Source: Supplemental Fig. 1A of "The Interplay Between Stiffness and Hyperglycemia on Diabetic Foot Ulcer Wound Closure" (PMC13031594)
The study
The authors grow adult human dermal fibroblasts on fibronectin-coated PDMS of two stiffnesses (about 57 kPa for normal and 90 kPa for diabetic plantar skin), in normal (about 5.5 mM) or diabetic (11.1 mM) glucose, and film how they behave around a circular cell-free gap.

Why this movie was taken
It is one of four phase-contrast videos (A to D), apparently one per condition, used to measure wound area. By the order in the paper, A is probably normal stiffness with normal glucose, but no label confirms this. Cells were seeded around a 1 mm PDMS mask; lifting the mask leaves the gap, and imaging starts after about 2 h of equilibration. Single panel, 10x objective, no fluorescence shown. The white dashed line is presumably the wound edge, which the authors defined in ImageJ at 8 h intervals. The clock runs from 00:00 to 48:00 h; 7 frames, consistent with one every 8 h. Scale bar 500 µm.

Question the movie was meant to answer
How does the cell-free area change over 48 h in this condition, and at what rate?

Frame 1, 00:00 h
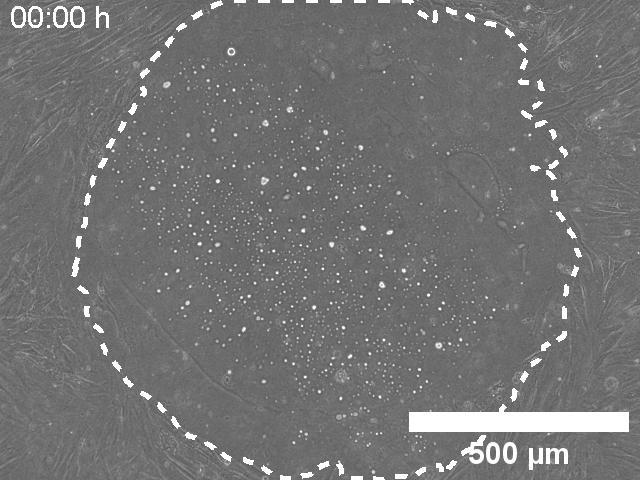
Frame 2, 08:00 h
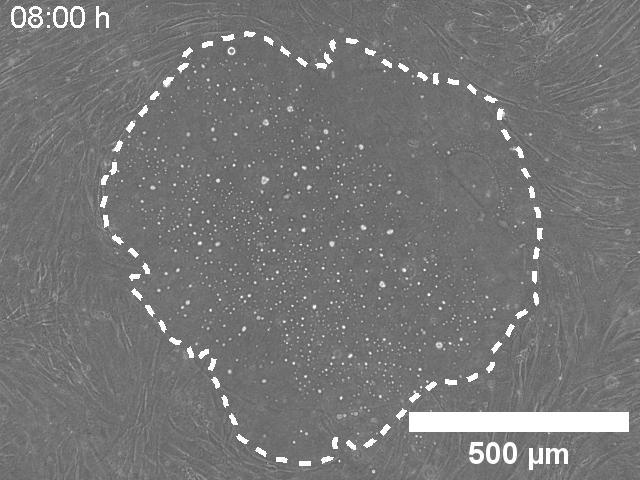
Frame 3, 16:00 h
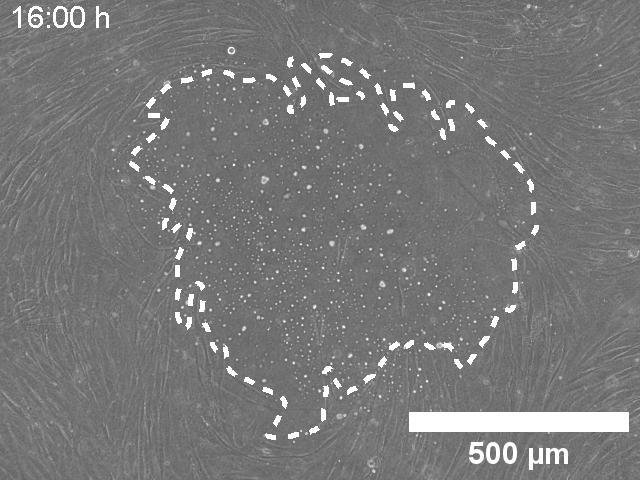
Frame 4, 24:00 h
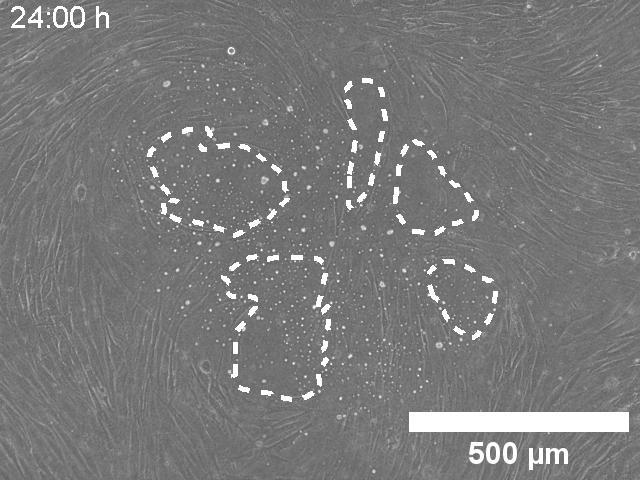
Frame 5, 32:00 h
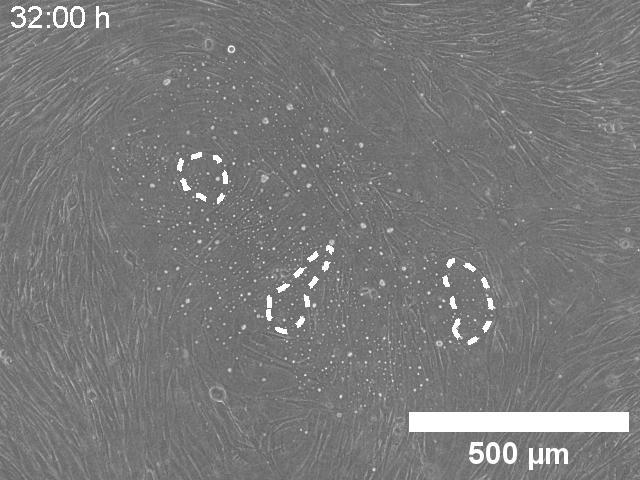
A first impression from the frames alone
The centre is covered before ground nearer the original rim. Seen: at 24 h thin cells occupy the centre while five traced bare islands lie around it. The right island then keeps its outer border to 32 h and is narrowed from the centre side. Known: simple edge advance would leave the centre until last. Inference: dispersed cells seed the middle and fill outward, so two populations (edge sheet and interior colonisers) may close the gap together. A single rim velocity does not describe this, and area loss will jump when islands are cut off, as in the 16-24 h interval.

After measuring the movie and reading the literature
Gap centre thinly covered before ground nearer rim
In one filmed gap in a layer of skin fibroblasts, the middle was thinly covered by cells at 24 hours while five patches nearer the rim were still bare, probably because a few fast cells from the rim ran ahead, although where those cells came from was not tracked in this gap.

What could not be tested comes first. This film has seven frames and no nuclear label, so the origin of its central cells was not tracked, and no test separates one cell population from two.

The observation itself holds. At 24 h the middle of this fibroblast gap carries thin cells while five traced bare patches surround it. Ground deeper than 500 um from the original rim is 1% bare, against 50% at 300-400 um. A line filter that masks the white debris finds almost nothing within 60 um of the centre at 0 and 8 h, then a clear rise at 16 h. At 24 h untraced deep ground has about three times the texture of the traced islands, but a third of that of the intact sheet. The right island narrows mainly from its centre side, 34 um against 7 um.

It is one wound. At 24 h the deepest point was still bare in the other three phase movies, and only later did each show a covered centre beside shallower bare ground.

The reader's mechanism is only partly supported. Several cells lie inside the gap at 16 h without visible contact with the edge, and the trace ignores them. But by 24 h aligned cells connect the lower sheet with the centre. One of three surviving islands moves inward, some deep ground is traced bare again, and central texture falls at 32 h. Stable outward filling from a central seed is not what is seen.

Sister wounds suggest where such cells come from. In both track movies opened, no tracked nuclei lie inside 60% of the field radius at the start, and the authors' drawn tracks lead from the rim across the middle. Against this, my automatic links reached the outer zone for only 13 of 53 fragments, and 2C has a few untracked bright spots inside at 0 h. None of the 40 fragments that begin inside starts before 7.7 h, which fits broken links better than resident cells. Rim-derived fast cells are therefore the best reading, about 75%; cells left under the mask are not excluded.

The supposed jump in area is not special: 0-8 h loses as much as 16-24 h, and the averaged curve is nearly straight.

The source paper already describes a few fast first-line cells followed by slower ones. Pioneer cells and the limits of leading-edge data are also in print. What remains is the order of coverage in one wound, and a caution about tracing.

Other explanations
(1) Separate interior colonisers or cells left under the mask: about 12%. For: isolated cells at 16 h, untracked bright spots inside 2C at 0 h, unrecognised objects inside the 1A gap at 0 h. Against: no line texture at the 1A centre at 0-8 h; 0 tracked nuclei inside 0.6 R at 0 h in 2 of 2 movies. A detached round cell that spreads later is not excluded.
(2) Tracing choice: about 10% as main cause, and a real contributor: the 16 h trace ignores interior cells, the 24 h trace excludes them. Against as the whole cause: untraced centre has about three times the line texture of traced islands. No blind retracing was done.
(3) Debris or focus: <3%; debris is present from 0 h and was masked.
(4) Locally unfavourable substrate delaying the islands: untested; the ground is covered by 40 h.
Area jump: losses per 8 h are 0.34, 0.18, 0.33, 0.15 mm2. The 16-24 h loss exceeds 8-16 h but not 0-8 h, and the mean curve is nearly straight to 24 h, so a special jump is not supported.

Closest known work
Nearest, opened: PMC13031594 (the source). Same: few fast first-line cells, then slower followers. Left as new: only the order of coverage and the peripheral islands in one wound, and the tracing caution.
PMC3897450, Do Pioneer Cells Exist? (opened, passages): 3T3 transwell data and scratch-assay modelling with a more motile subpopulation at the leading edge; not a closing circular gap.
PMC4208362 (opened, passages): short-time leading-edge data alone do not identify motility and proliferation; straight scratch, no islands.
PMC7529912 (opened, passages): human dermal fibroblasts closing a 1.4 mm circular gap, migration toward the centre and an edge rate; passages read do not report centre-first cover.
PMC4100022, PMC4506581, PMC11286127: listing only, not opened.

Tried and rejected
Automatic trace filling failed in a check for several frames, and in a check for all 0 h frames and for B and C at 8 h; those were not used (0 h used the convex hull). Fills for B at 24-32 h and D at 24-32 h may include thin covered strips between nested traces, so their bare areas are upper estimates. The first circle detection missed most nuclei and assumed the unlabelled bar was 500 um; redone as fractions of field radius. Automatic links failed to reach the rim for 40 of 53 fragments, so they do not prove rim origin. Line filter crashed once, rerun as a check. No blind retracing, no edge-advance versus dispersal simulation.

